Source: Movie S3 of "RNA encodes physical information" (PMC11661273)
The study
The authors change the CLN3 cyclin mRNA of the fungus Ashbya gossypii using only synonymous mutations, so the encoded protein is the same but the predicted diversity of shapes folded by the RNA is low (L designs) or high (H designs). CLN3 mRNA forms condensates with the RNA-binding protein Whi3. They compare Whi3 assemblies made with the different mRNAs, in vitro and in living cells.

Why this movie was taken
It is one of four time-lapses of living mutant strains. It shows several hyphae of the H1 strain (a high-diversity design), in which H1 is the only copy of CLN3, at its own locus and promoter. The single grey channel is Whi3-tdTomato, excited at 561 nm; brighter means more Whi3. The black, round excluded regions inside hyphae are nuclei. One view, one frame every 10 s for 2 min; clock in min:sec; scale bar 5 µm.

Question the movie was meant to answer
How is Whi3 arranged inside these hyphae, and does that arrangement change, move or stay the same over time?

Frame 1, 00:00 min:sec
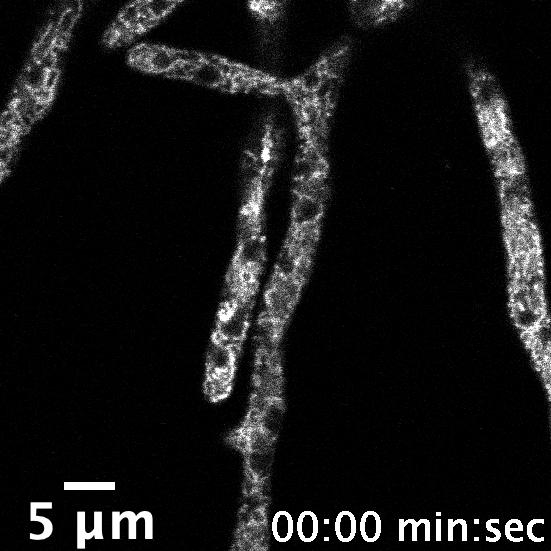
Each Ashbya hypha is a long tube in which many nuclei share one cytoplasm yet divide out of step. Earlier work in this fungus indicates that Whi3 supports this by binding CLN3 mRNA and condensing with it; weakening either step makes nuclei more synchronous, and larger assemblies are linked to repressed CLN3 translation (PMC13537349). H1 encodes the same cyclin, so the strain tests whether the mRNA's folding ensemble alone can change how Whi3 assembles in the cell.

At this moment Whi3 is not mainly in isolated round droplets on an even background. It forms a continuous, uneven meshwork through the cytoplasm, with strands and rims that outline dark nuclei about 2 µm wide and line parts of the hyphal edge. That pattern resembles endoplasmic reticulum and nuclear envelope. In budding yeast, Whi3 is closely associated with ER membranes (PMC9917509), so Ashbya Whi3 may be coating membranes too, or it may be an RNA-protein network squeezed between organelles; without a membrane marker I can't separate these. Some smaller dark spaces could be vacuoles.

The hyphae differ: the central one, ending in a rounded tip, also carries dense clumps and two small rings a little over 1 µm across, one mid-hypha and one between the two nuclei nearest the tip, while its neighbour has a finer, dimmer mesh. Focal depth may add to this difference. One frame cannot show whether the network is fluid or fixed; the next two minutes test that.

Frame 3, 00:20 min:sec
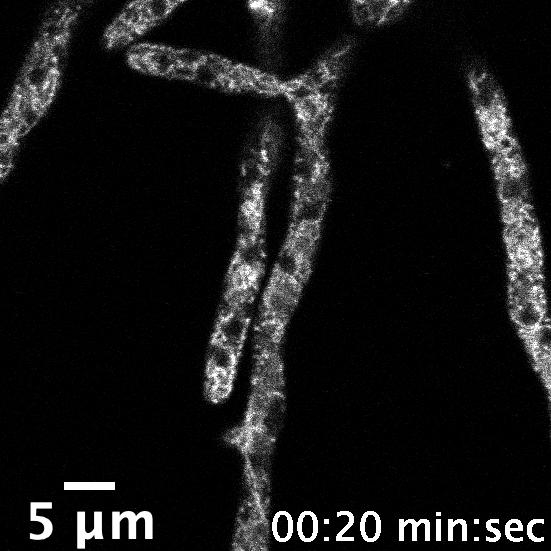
Whi3 rearranges within 10 to 20 s while the hyphae keep their shape and several of the larger dark nuclei stay nearly in place. In the central hypha, the mid-hypha ring is no longer distinct by 10 s, but the ring between the two nuclei nearest the tip stays clear at 10 s and is ragged by 20 s. The dense clump behind those nuclei opens into a loop around a dimmer centre at 10 s, then by 20 s is gone from this plane, leaving only a thin line along the rear nucleus. The bright patch at the far end shrinks to weaker spots. These clumps are therefore not fixed in place. They may be dispersing or moving, or simply leaving the thin optical section, so their loss does not prove they dissolved.

In the neighbouring hypha, a strand of Whi3 about 3 µm long already ran from the base of the short side bump at 0 s; by 20 s it is joined into one thin, nearly straight strand about 7 µm long. A droplet rounding up by surface tension would not take that form. Whi3 is more likely following an ER tubule or a cytoskeletal track, or being drawn out by cytoplasmic flow. The overall mesh persists while its fine strands change, which suggests a mobile network rather than a rigid gel.

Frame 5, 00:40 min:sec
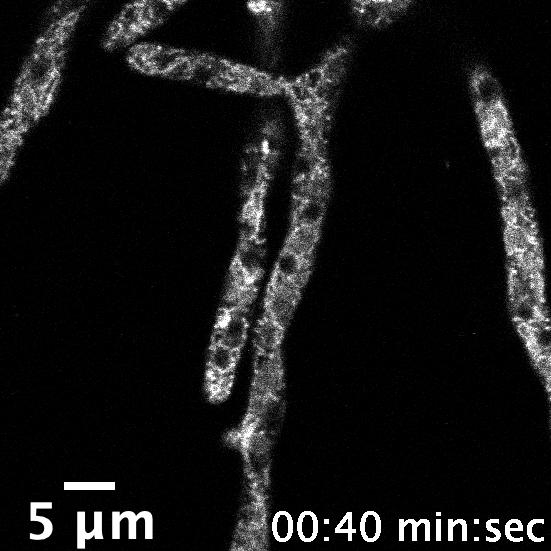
Whi3 keeps remodelling around nuclei that barely move. Below the side bump, the far half of the long strand breaks into beads by 30 s and has lost its line by 40 s, while the 2 to 3 µm nearest the bump is still drawn as a thin line. The long, straight form was therefore short-lived, but part of its path lasts. That fits a membrane tubule or track partly tilting out of the section, or Whi3 loading unevenly along one, better than a stable fibre.

Near the tip of the central hypha, a dense Whi3 clump appears against the rear nucleus by 30 s and stays until 40 s. It lies about 0.7 µm nearer the tip than the clump lost at 20 s, so it may be that clump shifted and back in focus, or newly gathered Whi3; the earlier loss need not mean dissolving. The tip-most nucleus is now bordered almost all the way round, as expected if Whi3 or its RNA sits along the nuclear envelope and attached ER, though cytoplasm squeezed around a nucleus could look similar. At this hypha's far end, a compact bright spot also persists from 30 to 40 s. Some clumps thus outlast the fine strands, within a mesh that endures overall.

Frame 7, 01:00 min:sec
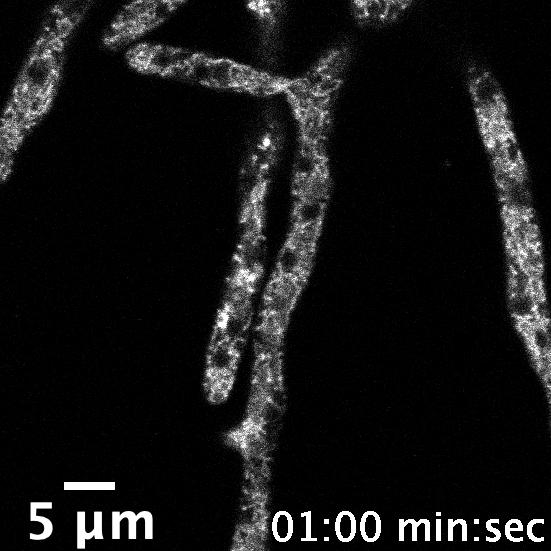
Whi3 now shows two lifetimes in the same cytoplasm: dense clumps that last tens of seconds, and a fine mesh that is redrawn every 10 s. In the central hypha, the clump against the rear nucleus near the tip stays through 60 s, about 30 s in all, changing outline but hardly its place. The far-end spot, elongated at 40 s, is nearly round at 50 s and slightly irregular at 60 s, and it has moved about 0.7 µm away from the tip. A soft assembly rounding up while carried along would do this, but two small particles shifting at the resolution limit would look the same.

Between these, on the tipward side of a mid-hypha nucleus, Whi3 breaks into several bright points by 50 s and forms a brighter patch by 60 s; brightness summed over that region hardly changes, so Whi3 is probably being rearranged there rather than added. Meanwhile, in the side branch, Whi3 rims outline rounded dark spaces more clearly by 60 s. The neighbouring hypha keeps its finer mesh along most of its length, but Whi3 gathers at the base of its side bump: the bright area there grows from about 2.5 to 3.6 µm² between 40 and 60 s. Unlike the clump by the rear nucleus it is broad and textured, perhaps ER or cytoplasm packed into a young branch site, so assembly state varies between and within hyphae despite the same CLN3 design.

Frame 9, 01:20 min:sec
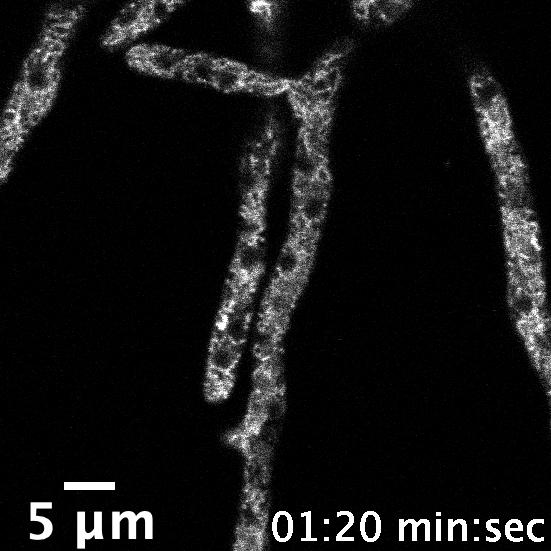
Whi3 clumps in one hypha now part ways. The clump against the rear nucleus near the tip of the central hypha holds its place to 80 s, about 50 s in all, so something probably anchors it there, perhaps the nuclear envelope or ER. The far-end spot instead becomes elongated and dimmer at 70 s and leaves only a faint point by 80 s. It did not stay round, which weakens my idea of a relaxing droplet; dispersal, or drift out of the section, fits better. The mid-hypha patch also loses brightness.

The finer Whi3 network becomes more sharply drawn elsewhere. In the side branch, rims enclose neighbouring round dark spaces, probably nuclei, and below the branch point a curved strand about 5 µm long runs to a small ring by 80 s. Rims joined to strands resemble nuclear envelope continuous with ER, though vacuole surfaces could also form rings. The right-hand hypha gains short bright streaks at its edge, so local enrichment isn't confined to the central hypha.

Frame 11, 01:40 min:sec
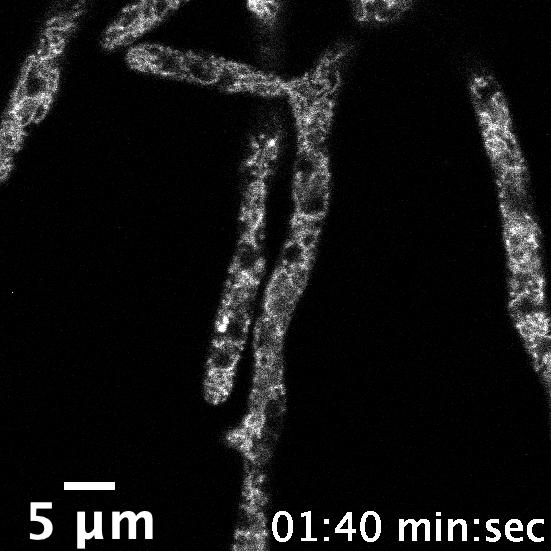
Whi3 redraws its network most strongly in the neighbouring hypha, where the mesh sharpens into continuous borders around dark spaces. A rim segment begins at 90 s just below a dark nucleus that has stayed near this site since the start, and by 100 s it is a band about 3 µm long crossing most of the hypha. A similar border crossed the tube under the same nucleus at 10 s, so this is probably its bordering cytoplasm or ER coming back into the section, not a new septum. Farther down, Whi3 lines the edge of a smoother stretch of cytoplasm. Between these, a smaller round dark space, a nucleus or vacuole, shifts about 1 µm toward the branch point from 80 to 100 s and keeps a Whi3 rim, so the mesh gives way as an organelle moves through it. The left-hand hypha also gains long, curved strands around its dark spaces, so the change is not confined to one cell region.

In the central hypha, the clump against the rear nucleus has now persisted about 70 s, which strengthens the case for anchoring. At the far end, the faint point seen at 80 s becomes compact and bright again by 100 s while moving about 0.9 µm tipward, so its dimming need not have been dispersal; drift through the focal plane fits, though regathering is also possible.

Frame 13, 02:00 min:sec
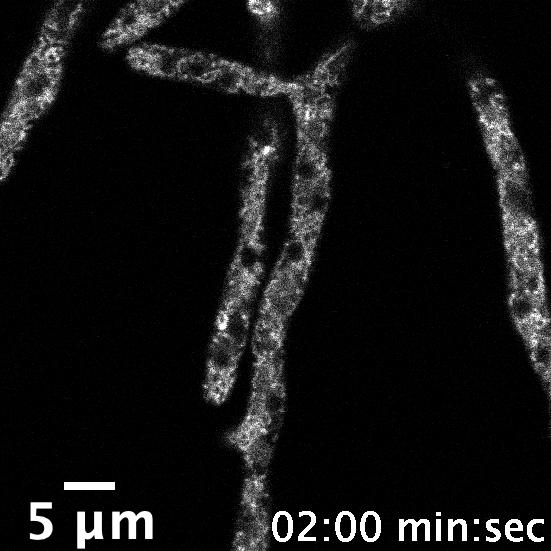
Whi3's network stays assembled while its parts keep turning over, so the sharpening I noted at 100 s was not a lasting trend. In the neighbouring hypha, the band across the tube weakens by 110 s and is gone from this plane by 120 s, leaving fine mesh. That argues further against a septum and fits a shifting ER sheet or organelle border. The left hypha's long strands also give way to finer texture, while the side branch gains a rim and a looped strand around its dark spaces.

In the central hypha, the clump against the rear nucleus has lasted about 90 s; by 120 s it closes into a ring around a dimmer centre, the form the clump there also had at 10 s, perhaps several particles or Whi3 around a vesicle. A hollow form argues against a plain filled droplet. The far-end spot draws out along a short strand at 110 s, then is compact again, about 1 µm tipward of its place at 100 s. It had moved the other way between 40 and 50 s, so it may wander or be pulled along the mesh rather than stay tethered.

Over two minutes, then, this H1 strain keeps Whi3 in a mobile meshwork that fills the cytoplasm and rims nuclei, with a few durable clumps. Whether RNA folding causes this needs the other strains.

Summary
Ashbya hyphae are shared cytoplasms whose nuclei divide out of step. Earlier work indicates that Whi3 supports this by condensing with CLN3 mRNA (PMC13537349). Here, with H1 as the only CLN3, Whi3 forms an uneven mesh that fills the cytoplasm and rims dark nuclei from 0 s to 120 s. Its fine parts turn over within 10 to 20 s. In the neighbouring hypha, a strand about 3 µm long at 0 s spans about 7 µm at 20 s, then loses its far half by 40 s and the rest by 60 s. A band under a dark nucleus crosses that hypha at 100 s, as a similar border did at 10 s, and is gone by 120 s. Whi3 also gathers broadly at this hypha's side bump, most at 60 s. A few dense clumps in the central hypha last longer. One beside the rear nucleus near the tip is present from 30 to 120 s; an earlier clump about 0.7 µm away, missing at 20 s, may be the same one. A spot at the far end moves back and forth by about 1 µm, fades near 80 s, and is bright again at 100 and 120 s. Total signal falls by about 14%, probably through bleaching, and in a thin optical section disappearance can mean dispersal, movement or loss of focus.

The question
Mostly answered for arrangement, partly for dynamics. Whi3 lies mainly in a continuous, network-like pattern with rims around nuclei and a few dense clumps, rather than mostly in separate round droplets; this is clear at 0 s and still true at 120 s. The overall arrangement persists while its details move: comparing 40, 60, 100 and 120 s shows strands and rims redrawn, whereas the clump beside the rear nucleus stays within about 0.5 µm. The companion movies differ in the expected direction: L1 and L2 hyphae hold compact, bright Whi3 bodies, while H2 has a mesh like H1. Spots more than 2.2 times their local surroundings cover about 2 to 5% of hyphal area in L1 and L2 but at most 0.5% in H1 and H2. That links the mesh to the high-diversity designs, but with one movie per strain, no wild type, and differences in hyphae and imaging, it does not prove that RNA folding is the cause. The movie also cannot show whether Whi3 molecules exchange within these structures, whether the mesh follows membrane, or whether clumps dissolve and reform.

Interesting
1. Whi3 rims join strands, resembling nuclear envelope and ER (neighbouring hypha, 100 s; side branch, 120 s). Whi3 may sit on membrane, as it does on the ER in budding yeast (PMC9917509), perhaps near translating ribosomes. Moderate confidence, since cytoplasm squeezed between organelles could look alike. Test with an ER marker, then by disrupting ER shape.

2. The clump beside the rear nucleus persists and is sometimes hollow (10 and 120 s), while the neighbouring hypha has only a broader patch at its side bump. The clump may be anchored, and could reflect that nucleus's cell-cycle stage, or local age or stress. I am confident it persists, but the cause is a guess. Test with z-stacks, CLN3 RNA labelling, a spindle-pole marker and FRAP.

3. In the neighbouring hypha, a small dark space, nucleus or vacuole, shifts about 1.5 µm toward the branch point between 40 and 120 s. It can be followed from frame to frame, and the dark nucleus ahead of it moves about 1 µm the same way after 60 s, while the hyphae and the two nuclei nearest the central tip stay within about 0.5 µm, so this is not stage drift. Whi3's mesh therefore probably yields to organelle motion. Moderate confidence, because focus also changes. Test with histone and vacuole markers, with and without microtubule inhibitors.

